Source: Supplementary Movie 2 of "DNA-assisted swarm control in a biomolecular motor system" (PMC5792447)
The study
The authors attach single-stranded DNA to microtubules gliding on a kinesin-coated glass surface and test how added DNA strands, light and filament stiffness affect their movement and interactions. This is a purified system without cells: pig brain tubulin, recombinant human kinesin-1, and ATP as fuel.

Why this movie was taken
It uses the flexible microtubules, polymerised with GTP; other movies use stiffer ones made with GMPCPP. Red filaments carry TAMRA-labelled receptor DNA (r-DNA1) and green ones FAM-labelled receptor DNA (r-DNA2); red and green overlap looks yellow. Mean lengths given for such filaments are about 22 µm (red) and 16 µm (green). The movie covers several conditions: receptor DNA only, a strand partly complementary to both receptors (l-DNA1), and a strand designed to pair with l-DNA1 (d-DNA). Epifluorescence microscopy, about 25 °C, one merged-colour view. Scale bar 20 µm; playback 100 times real speed. The exact times of the frames are not stated.

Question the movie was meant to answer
How do flexible microtubules move and arrange themselves relative to each other under these DNA conditions?

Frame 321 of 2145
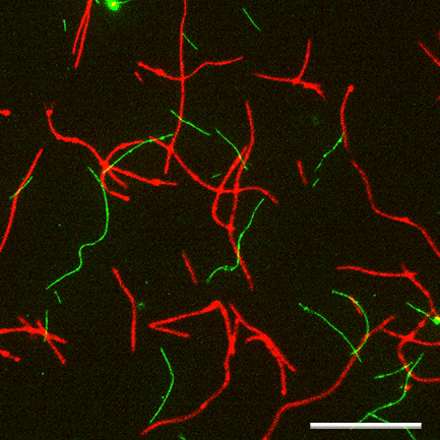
This is a gliding assay rebuilt from purified parts. Kinesin-1 is fixed to the glass by its tail, and its ATP-driven heads step toward each microtubule's plus end, so the filament is pushed along minus end first. In such assays the free leading tip swings thermally until it meets the next motor, which sets the path, and flexible GTP-grown filaments wander more than stiff ones. Each microtubule also carries receptor DNA: r-DNA1 (TAMRA) on one population, r-DNA2 (FAM) on the other. The receptors should not pair directly. l-DNA1 can bridge them, and d-DNA should pair with l-DNA1 and remove the bridge. The experiment asks whether this chemical switch can turn independent gliders into a group, and back.

Here the two populations look largely unlinked. r-DNA1 and r-DNA2 filaments point in many directions and share signal mainly at short crossings, rather than along aligned, mixed bundles. That fits the receptor-only condition, though the frame does not identify it. Several filaments curve or kink sharply, consistent with low stiffness and uneven motor forces. Some r-DNA1 filaments meet in thick, branched clusters, which could be chance overlaps or weak sticking within that population. One still cannot show gliding; later frames must test whether these contacts last.

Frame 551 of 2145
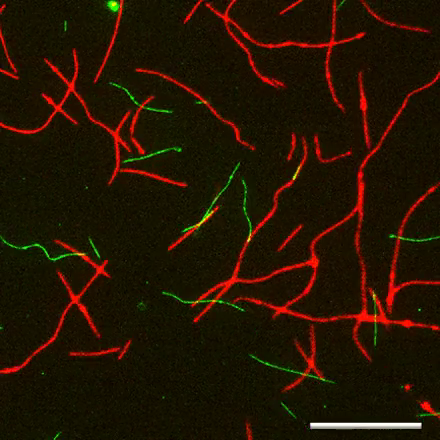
Kinesin is carrying the microtubules across the glass: nearly every filament has been replaced or repositioned, while a bright aggregate and a short r-DNA2 fragment beside it stay fixed. Those landmarks rule out drift of the whole field. The fragment is probably held by inactive motors or stuck to the glass. Filaments turn over too quickly between views to follow individually, so speed and polarity remain unknown.

The two populations still behave as largely independent gliders. r-DNA2 microtubules remain mostly single and meet r-DNA1 filaments at varied angles. Even the pair now lying partly side by side shares only a short stretch, with no mixed bundles accumulating. This strengthens the receptor-only reading, because a working l-DNA1 bridge should hold such encounters together.

The earlier r-DNA1 clusters did not persist in place, which weakens the idea of fixed adhesion. A branched r-DNA1 network has now appeared, after a sparser phase, but crossings in a locally crowded area could explain it; brief sticking or co-transport remains possible.

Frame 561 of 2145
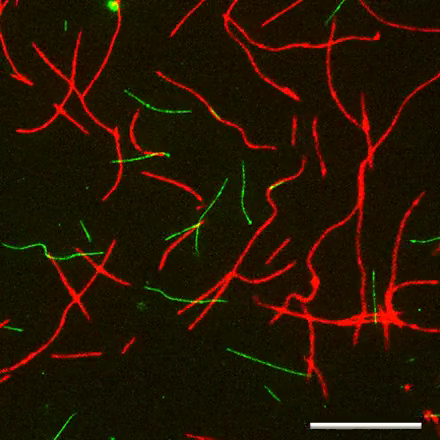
Kinesin has now pushed each microtubule a few micrometres along its own length, so individuals can be followed and directions read, which the last note could not do. Each body threads roughly the path its front laid down; since kinesin-1 walks toward the plus end, the leading tips should be minus ends. Both populations advance by similar distances but in unrelated directions, so receptor type does not obviously affect transport.

Several r-DNA1 crossings stay in place while both filaments slide through them, and one network link opens as its filament's rear end withdraws. This favours temporary overlaps over glue. The r-DNA1/r-DNA2 pair that lay side by side also splays apart, again consistent with no bridge. Two short r-DNA2 segments do lie along r-DNA1 filaments, possibly by steric guidance or brief sticking.

Near the crowded junction, one r-DNA1 filament folds into tight bends, probably because motors behind keep pushing against an impeded front, and low stiffness lets it buckle.

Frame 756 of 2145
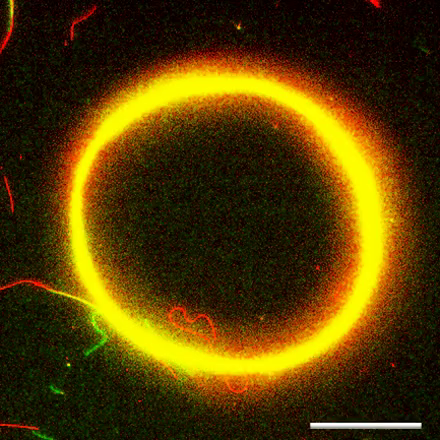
With linker DNA now present, r-DNA1 and r-DNA2 microtubules have become one collective structure: a closed ring about 50 µm across in which both labels overlap all the way round. This is a new recording, so the ring's assembly was not seen. Its circumference, roughly 160 µm, far exceeds a filament's 16–22 µm, so many microtubules must overlap end to end and side by side; saturation prevents counting them.

l-DNA1 probably holds aligned filaments together after collisions, while kinesin keeps pushing. A flexible bundle can then curve until its front meets its own tail, where more bridges would close the loop. Circulation would require largely shared polarity, but one view cannot show rotation.

Few single filaments remain nearby, consistent with recruitment. A partly mixed strand meets the ring almost tangentially, either joining or leaving, and sharply looped r-DNA1 filaments beside it show how readily these microtubules bend. The contrast supports the earlier receptor-only reading.

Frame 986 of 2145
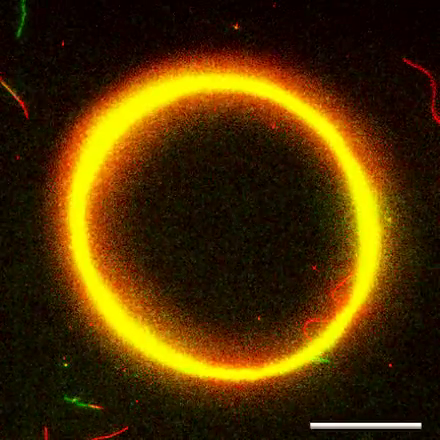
Kinesin is now visibly driving the ring as a rotor, supplying the motion the last note could not test. Its thin sector travels from the left flank through the bottom to the lower right while a thick sector moves from the right over the top, giving roughly a third of a counterclockwise turn past specks fixed to the glass. Diameter and centre barely change, so l-DNA1 bridges probably hold the bundle closed while motors push it along its own contour. Net circulation implies mostly shared polarity.

The ring also exchanges members. Two r-DNA1 filaments approach the left flank and disappear into it, apparently captured. The mixed strand seen earlier withdraws outward, so it was probably leaving; an r-DNA1 filament and a short mixed pair also peel off near the bottom. These depart against the circulation, so they may be opposite-polarity filaments held by too few bridges. Looped r-DNA1 filaments at the inner edge probably buckle because part is held while motors push the rest.

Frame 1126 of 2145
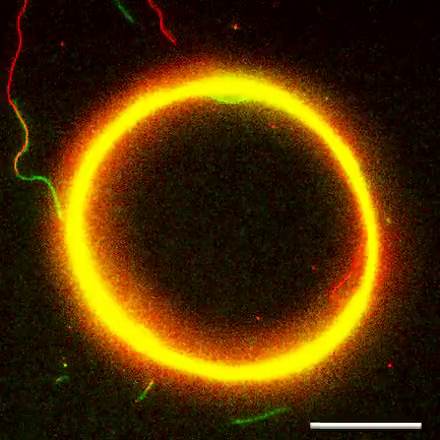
Kinesin keeps the ring circulating. A slight r-DNA2-rich patch on its inner edge travels from the right flank to the top, and the thick sector shifts from upper left to lower left, adding about a fifth of a turn counterclockwise. Diameter barely changes, so the bridged bundle remains mechanically closed.

Recruitment and loss continue together. The mixed strand on the left glides into the flank and disappears along its length. A longer r-DNA2/r-DNA1 chain follows; its tip meets the ring along the direction of circulation, then the trailing part bows into an S, probably because motors push it faster than its front can enter. An r-DNA2 filament peels off the lower right and glides clockwise beneath the ring, supporting expulsion of opposite-polarity members.

The inner r-DNA1 loops swell, fold and shrink to a short strand, yet one bend stays put on the glass as the ring passes. That refines the earlier buckling idea: an inactive motor may hold it, or counter-directed gliding may oppose the ring's pull.

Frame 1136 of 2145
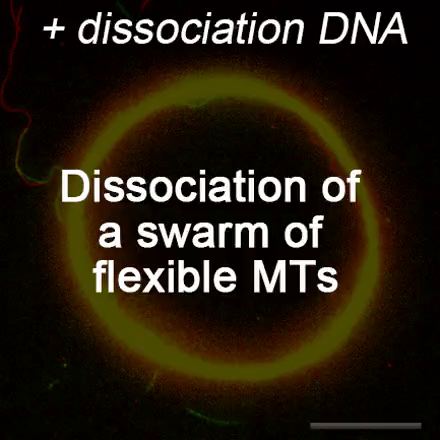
The ring is still a bridged, kinesin-driven rotor, and this interval shows no dissociation. Its overall dimming comes from the title fade, not from filament loss; diameter and mixed labelling hold, and the r-DNA2-rich patch moves a little further counterclockwise along the top.

At the left flank, the incoming mixed chain folds more deeply as its front lies along the ring. This supports the idea that motors feed the rear forward faster than the front can be taken in, so the flexible chain buckles. The r-DNA2 filament beneath continues clockwise, gliding freely, while an r-DNA1 filament above the ring withdraws from it.

The caption announces d-DNA, but these are probably the last linker-only views. By design, d-DNA should pair with l-DNA1 more favourably than the receptors do, stripping out bridges without stopping kinesin. If so, the microtubules should separate but keep gliding; a stalled or broken bundle would suggest motor failure or mechanical damage instead.

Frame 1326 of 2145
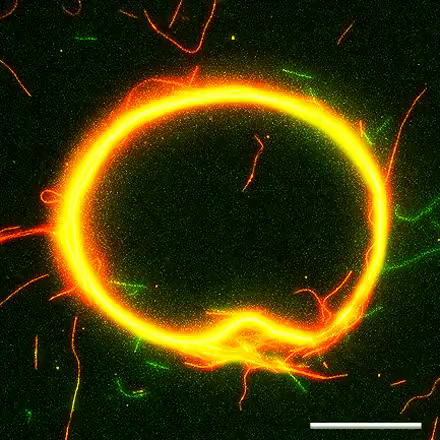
With d-DNA announced, the bundle appears to be losing cohesion, but it is not yet dispersed. The fixed specks keep the same mutual positions as in the linker view, apart from a small shift and a turn of about one degree, and the loop lies in the same place at nearly the same mean width (about 51 µm, against 53). This is therefore the same patch of glass and probably the same ring, seen after an unfilmed gap in which it began to deform. Both labels still overlap around a closed loop, meaning many l-DNA1 bridges or entangled contacts remain. The bottom sector, however, has split into an inward-buckled strand and a frayed outer one with splayed ends. Motors pushing a bundle whose filaments are no longer uniformly coupled, or whose front is obstructed, could produce this buckle.

Single r-DNA1 and r-DNA2 filaments project from the ring's flanks and lie separately around it, more than near the linker-only ring. That fits d-DNA removing bridges and releasing members from the edges first, perhaps because they have fewer partners. The linker-only ring also exchanged filaments, though, and one view cannot separate leaving from joining. Outward gliding and progressive thinning would settle it.

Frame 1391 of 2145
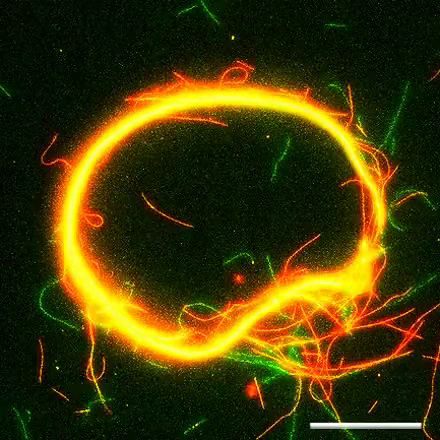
Kinesin is now pulling apart a bundle that is losing its cohesion, and the outward release the last note asked for is visible. The frayed strand below the ring opens into a fan of crossing r-DNA1 and r-DNA2 filaments, many showing one label, and the right flank then thins and splits into separate strands. This is the result expected if d-DNA removes l-DNA1 bridges, although much of the released material is still tangled.

The inward buckle grows and shifts counterclockwise, while bundle material piles into a knot at the lower right. Probably the still-cohesive bundle on the lower left is pushed into a weakened or obstructed stretch, and bending there may help peel filaments away.

Motor failure is unlikely: a single r-DNA1 filament inside the ring glides away and turns while fixed specks stay put. The upper and left arcs remain thick and mixed, so dissociation is uneven and incomplete, perhaps because densely bridged regions take longer to come apart.

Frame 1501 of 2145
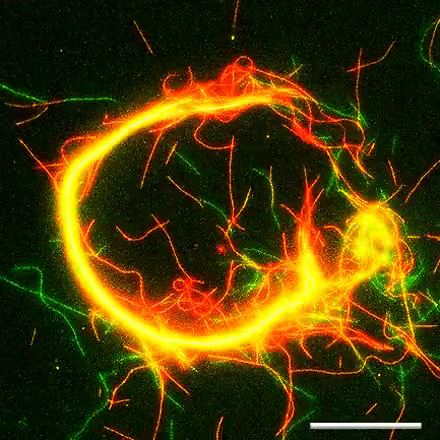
The bundle has opened: it no longer circulates as a closed ring, but kinesin still drives its parts. The right flank unravels first into crossing strands, and the rear end of the thick upper arc recedes counterclockwise toward the top. This probably combines continued gliding with loss of filaments.

At the lower right, the advancing bundle runs into the knot and crumples. The earlier broad buckle straightens, then sharpens into a zigzag, and a spear finally shoots from its corner into the interior, with r-DNA1-rich tips and a thick, jointly labelled base. Motors seem to compress the bundle against an obstruction, so that its front is redirected off the circular path instead of following the bend. The knot itself loosens into a hollow, mixed tangle.

Bending alone could shred a bundle, but single filaments also emerge along the smoothly curved bottom and spread through the once nearly empty interior. That favours widespread bridge removal by d-DNA. The left arc remains thick and mixed, so release is still incomplete.

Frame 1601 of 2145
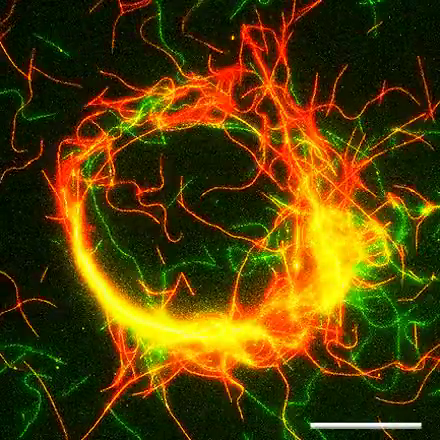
Dissociation now spreads through the bundle itself while kinesin keeps gliding its parts counterclockwise. The upper arc thins and splits along its length into separate r-DNA1 and r-DNA2 strands, so its thick mixed rear now begins only partway down the left flank. Just outside the top of the arc, a tangle loses its r-DNA2 signal and becomes almost purely r-DNA1, while r-DNA2 filaments gather separately in the interior. Because strands come apart by label, and many do so where they lie, the retreat cannot be gliding alone, which supports d-DNA stripping out l-DNA1 bridges.

The spear at the lower right advances with its thick mixed core following the r-DNA1-rich tips. It pushes upward, meets strands from the top, then swells into a broad mixed mass as material arrives from behind. The old knot unwinds into loops, and the bottom bundle frays, leaving a diffuse tangle before the mass.

Single filaments multiply outside and keep moving past fixed specks, so motors remain active. Persistent mixing in the dense mass may reflect remaining bridges or simply entanglement.

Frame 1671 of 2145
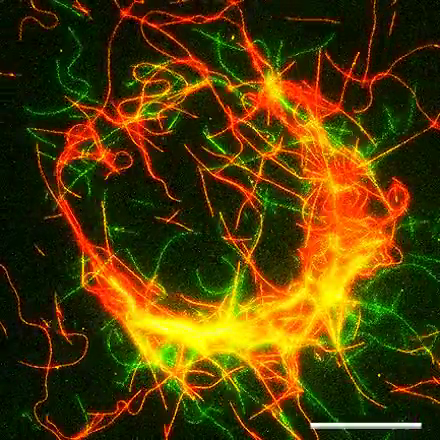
The largest mixed mass is now coming apart, and kinesin is carrying its members onto separate paths. The compact mass on the right flank loosens into a broad mesh of crossing, mostly r-DNA1 strands, while mixed material spreads counterclockwise up that flank to a small bright knot near the top. The jam there was therefore temporary, which weakens the idea of a permanent obstruction.

The thick rear retreats down the left flank to the lower left, leaving only thin r-DNA1-rich strands behind. Late in the interval its smooth contour also splits. The upper arc thins to an open lattice of loops.

Inside the old ring, two r-DNA1 filaments glide steadily, one behind the other, toward the upper left, cutting across the former circular path rather than following it. More strands and r-DNA2 filaments enter from the right. Transport is intact while coupling fails, as expected if d-DNA sequesters l-DNA1. The bottom stays dense and mixed, probably from residual bridges, crowding or entanglement.

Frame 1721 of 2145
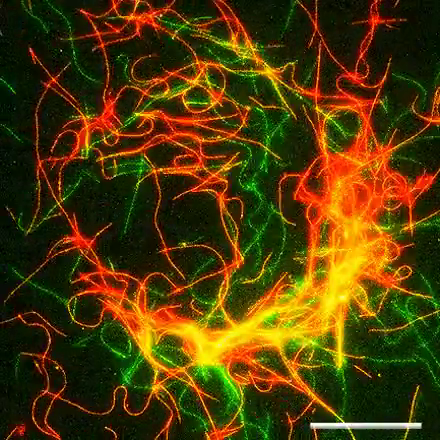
Sorting by label, already under way along the upper arc, now reaches the bottom bundle as bridges fail and kinesin carries the released filaments away. A nearly pure r-DNA2 group first projects inward from that bundle, then apparently detaches and glides up through the old ring's interior as a loose stream. A second r-DNA2 tuft grows outward below the same sector. Mechanical tearing alone should leave mixed fragments, so this separation by label supports loss of l-DNA1 bridges. Why r-DNA2 filaments leave together is unclear; shared polarity or guidance along neighbours could explain it.

The thick rear at the lower left splays into curling, mostly r-DNA1 strands, and the bottom bundle thins and kinks into a V. The bright knot near the top moves outward and frays into separate strands. r-DNA1 filaments spread across the upper interior in roughly parallel leftward rows.

Mixed material persists from the bottom into the right flank, where r-DNA1 filaments also remain crowded, so dissociation is advanced but uneven.

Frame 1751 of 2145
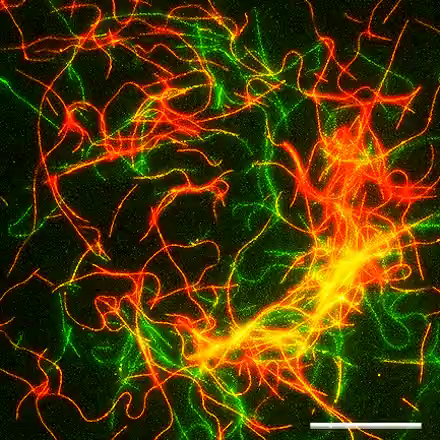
Kinesin keeps hauling released microtubules out of the old ring, so the jointly labelled structure shrinks from its rear. The left arm of the V unravels into curling r-DNA1 strands and separate r-DNA2 tufts, and what stays mixed straightens into a tapering bar from the bottom to the right flank. Its front now points outward along its own axis, leaving a mostly r-DNA1 mesh above. Probably too few bridges remain to hold the bundle to a curved path.

The label sorting continues. The inner r-DNA2 stream climbs and disperses, and the tuft below the bottom bundle glides outward and thins. Inside the ring, r-DNA1 filaments travel up, turn left, then head downward as a loose group, their rear ends threading the same bend. Since r-DNA1 filaments also gathered in the apparent receptor-only condition, such grouping may reflect guidance or weak sticking rather than l-DNA1 bridging. Yet the compact r-DNA1 star on the left flank dissolves, so these associations seem temporary.

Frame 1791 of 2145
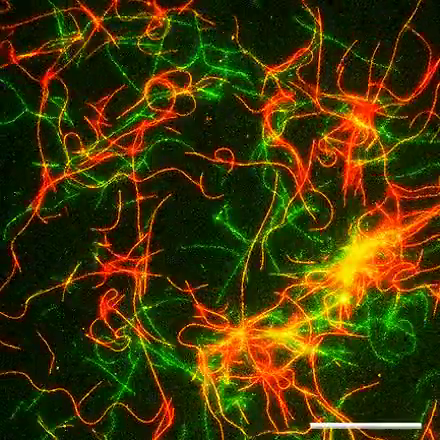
The last mixed bundle is breaking in two as kinesin carries its released members off along different paths. The tapering bar thins at its middle: a compact mixed mass remains on the right flank, while the bottom part spreads into a tangle rich in r-DNA1 with only a small jointly labelled core. From the mass's outward front, mostly r-DNA1 strands fan away, and r-DNA2 filaments curl separately below it.

The r-DNA1 mesh above the bar largely separates. Its rear ends withdraw upward, opening a gap that only a few strands still cross, and its members draw into a tight star. Beside it, an r-DNA1 group glides up and hooks at its leading end. The mesh was therefore leaving the bundle, rather than simply being left behind.

Splitting by label again fits d-DNA removing l-DNA1 bridges. r-DNA1 filaments still regroup, however, including a new crossing cluster on the left, so guidance or weak sticking independent of the linker remains plausible. The mixed mass's persistence may reflect residual bridges or entanglement.

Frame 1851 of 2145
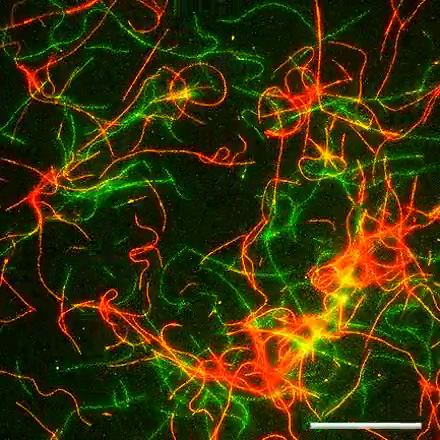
Release now reaches into the last dense mass, though not yet its centre. On the right flank, the jointly labelled mass opens into a mostly r-DNA1 mesh with clear holes, leaving a small overlapping patch at its inner edge that hardly moves. An r-DNA2 tuft emerges from the top of the mass and joins r-DNA2 filaments above, while the mixed strand pointing outward thins to r-DNA1 and disappears. Separation by label again fits d-DNA removing l-DNA1 bridges. Much of the mass was therefore only slow to release; whether the small patch will follow cannot be told yet.

Kinesin still reshuffles the filaments. The tight r-DNA1 star at the upper right dissolves as the r-DNA1 cluster beside it grows, probably by taking in some of its members. At the bottom, r-DNA1 strands trail into a long tangle with one remaining mixed patch, which also stays in place. r-DNA2 filaments also form a loose sheaf on the left, so same-label grouping is not peculiar to r-DNA1. Mutual guidance or weak sticking could explain it, and the star's loss shows that at least some groups are short-lived.

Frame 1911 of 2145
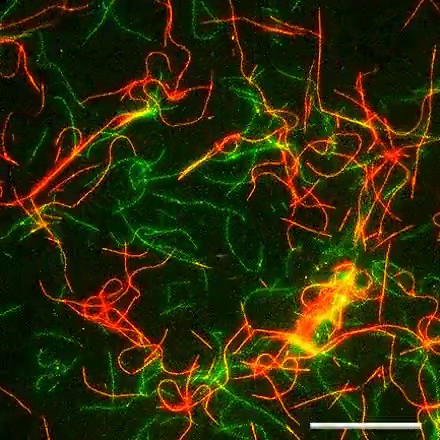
Most of the released r-DNA1 population now leaves the right flank, but one mixed remnant holds on. The open mesh there streams upward as roughly parallel strands, then scatters into crossings and a new star at the upper right. Below it, the two jointly labelled patches become joined by strands into one compact mass. Both patches keep their places, and the total area where the labels overlap stays about level or falls slightly, so this is rearrangement around existing remnants rather than reassembly. Loops at the mass's upper end hardly shift while free filaments around it move on, so it is probably a local jam held by residual l-DNA1 bridges, entanglement or opposing motor forces; the labels alone cannot separate these.

Elsewhere, disassembly continues. The bottom r-DNA1 tangle shrinks to small loops, an r-DNA2 star forms beside the mass and disperses, and the left r-DNA2 sheaf fans out and loosens. At the upper left, however, r-DNA1 filaments draw into a long, tight bundle with a mixed end. That could be guidance or weak sticking, so d-DNA has not abolished all association.

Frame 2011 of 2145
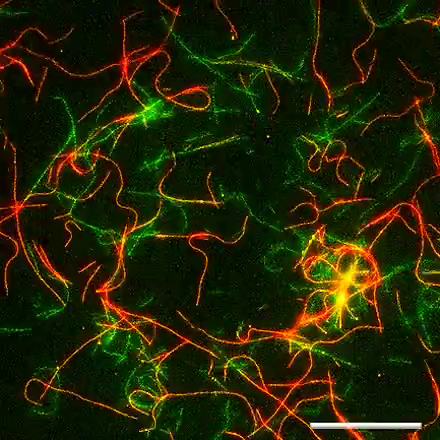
The last mixed remnant on the right flank is being stripped down to its core, as kinesin carries off the filaments that are no longer tightly held. Its r-DNA1-rich side loosens first. An r-DNA1 group then streams out of the lower end and away, leaving a thinning, mostly r-DNA1 tail. What remains is a compact, jointly labelled star that stays in place, with filaments radiating from it and r-DNA1 loops bending around its upper side. Free filaments nearby keep moving, so motors are active and the star is probably a jam whose members are pushed in conflicting directions. Residual l-DNA1 bridges or entanglement could both hold it.

The r-DNA1 bundle at the upper left glides outward, bunches into a star and then disperses, while its mixed end becomes a mostly r-DNA2 tuft. That weakens persistent adhesion as the explanation for it, and again shows separation by label. The upper-right r-DNA1 star also tightens, then scatters. Most of the surface now holds independently gliding filaments, much as in the apparent receptor-only condition.

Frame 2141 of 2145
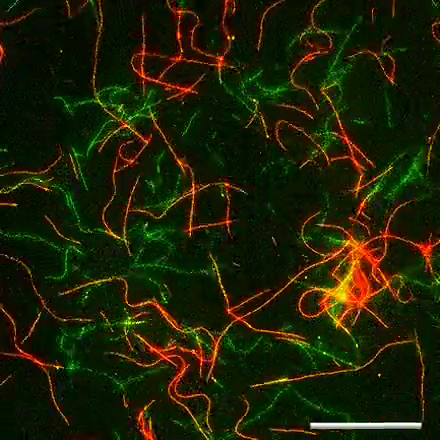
Kinesin keeps nearly all released microtubules gliding, so the former ring has become a dispersed population, and only the right-flank remnant holds on. Its r-DNA1 strands comb off toward the upper inner side, shrinking the jointly labelled core to a small spot. r-DNA1 filaments then gather around it again, and several bend into loops beside it. The surrounding r-DNA1 filaments change while the core stays put and keeps both labels. Attachment to the glass, perhaps through inactive motors, could explain the immobility and why arriving filaments stall and buckle, but not why the two labels remain together; residual l-DNA1 bridges or entanglement within a stuck remnant are at least as likely. Just below it, an r-DNA2 filament and an r-DNA1 segment hardly move throughout, showing that sticking does occur nearby.

Elsewhere, grouping is brief: an r-DNA1 star at the lower left becomes mixed, then sheds its members downward, and a looped cluster at the upper left disperses. No new ring forms. Together this supports d-DNA reversing the swarm by removing bridges without stopping transport, although dissociation remains incomplete.

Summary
Surface-bound kinesin-1 uses ATP to push microtubules, while DNA strands determine whether neighbours stay linked. The labels do not give real times, so I use frame numbers. In the apparent receptor-only condition (321–561), r-DNA1 and r-DNA2 filaments glide in unrelated directions, bend readily and slide through crossings. With linker DNA (756–1136), they form a mixed ring about 53 µm across. It turns counterclockwise by a little over half a turn at nearly constant diameter while capturing and losing filaments, probably because l-DNA1 bridges hold a largely co-polar bundle closed. Its assembly is not shown.

After d-DNA is announced, the same patch of glass returns after an unfilmed gap, so this is probably the same ring; its still mixed loop frays and buckles (1326–1391). It has opened by 1501, splits along its length by 1601, and begins sorting by label at about 1550, when an almost pure r-DNA1 tangle appears above it; r-DNA2 groups stream out by 1721. From 1326 to 1721 the area of strong label overlap falls by more than 80%, while the area showing mainly r-DNA1 about doubles. By 1791 the last bundle is breaking in two. By 2141 most filaments glide separately, with one remnant on the right flank. Gliding continues throughout, so cohesion fails rather than the motors.

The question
Flexible microtubules glide independently with receptors alone, circulate together as a mixed ring with linker DNA, and return largely to separate gliding after d-DNA. The movie shows these arrangements clearly: compare 321–561, 986–1126 and 1501–2141. It answers the mechanism only partly. Label-specific release with continued transport, probably from the same ring, fits d-DNA removing l-DNA1 bridges, but bridges are not imaged, no untreated ring is followed equally long, and dissociation is incomplete. Related work reports that enough d-DNA dissociates such swarms almost completely (PMC6079095). Low stiffness plausibly permits closure into a ring, and stiff filaments with linker form translating bundles in the companion Movie 1. However, those filaments are also visibly shorter, and shortening flexible filaments by itself switches swarms from circular to translational motion (PMC6079095), so length matters too.

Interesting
First, the ring may sort filaments by polarity. Some members leave against its circulation (986–1126), perhaps because opposing motor forces overcome too few bridges. In related work, filaments meeting head-on passed without joining (PMC6079095). I am moderately sure of the departures but unsure of the cause. Polarity-marked microtubules, tracked through entry and exit, would test it.

Second, filaments with the same label regroup after release: r-DNA1 as a tangle above the arc (about 1550), r-DNA2 as a stream (1721), and r-DNA1 again as transient stars (1791–2011). Weak sticking within a population, crowding or guidance could explain this. The grouping is clear; its cause is not. Swapping dyes and receptors, and comparing DNA-free filaments at equal density, would separate these.

Third, dissociation is uneven, and one jointly labelled core stays at the same spot from about 1813 to the end while the r-DNA1 filaments around it change. Inactive motors could pin it, but they would not by themselves keep both labels together, so residual bridges or entanglement in a stuck remnant are at least as likely; my confidence is low. Labelled l-DNA1, varied d-DNA doses and mapping of fixed motor defects could distinguish them.

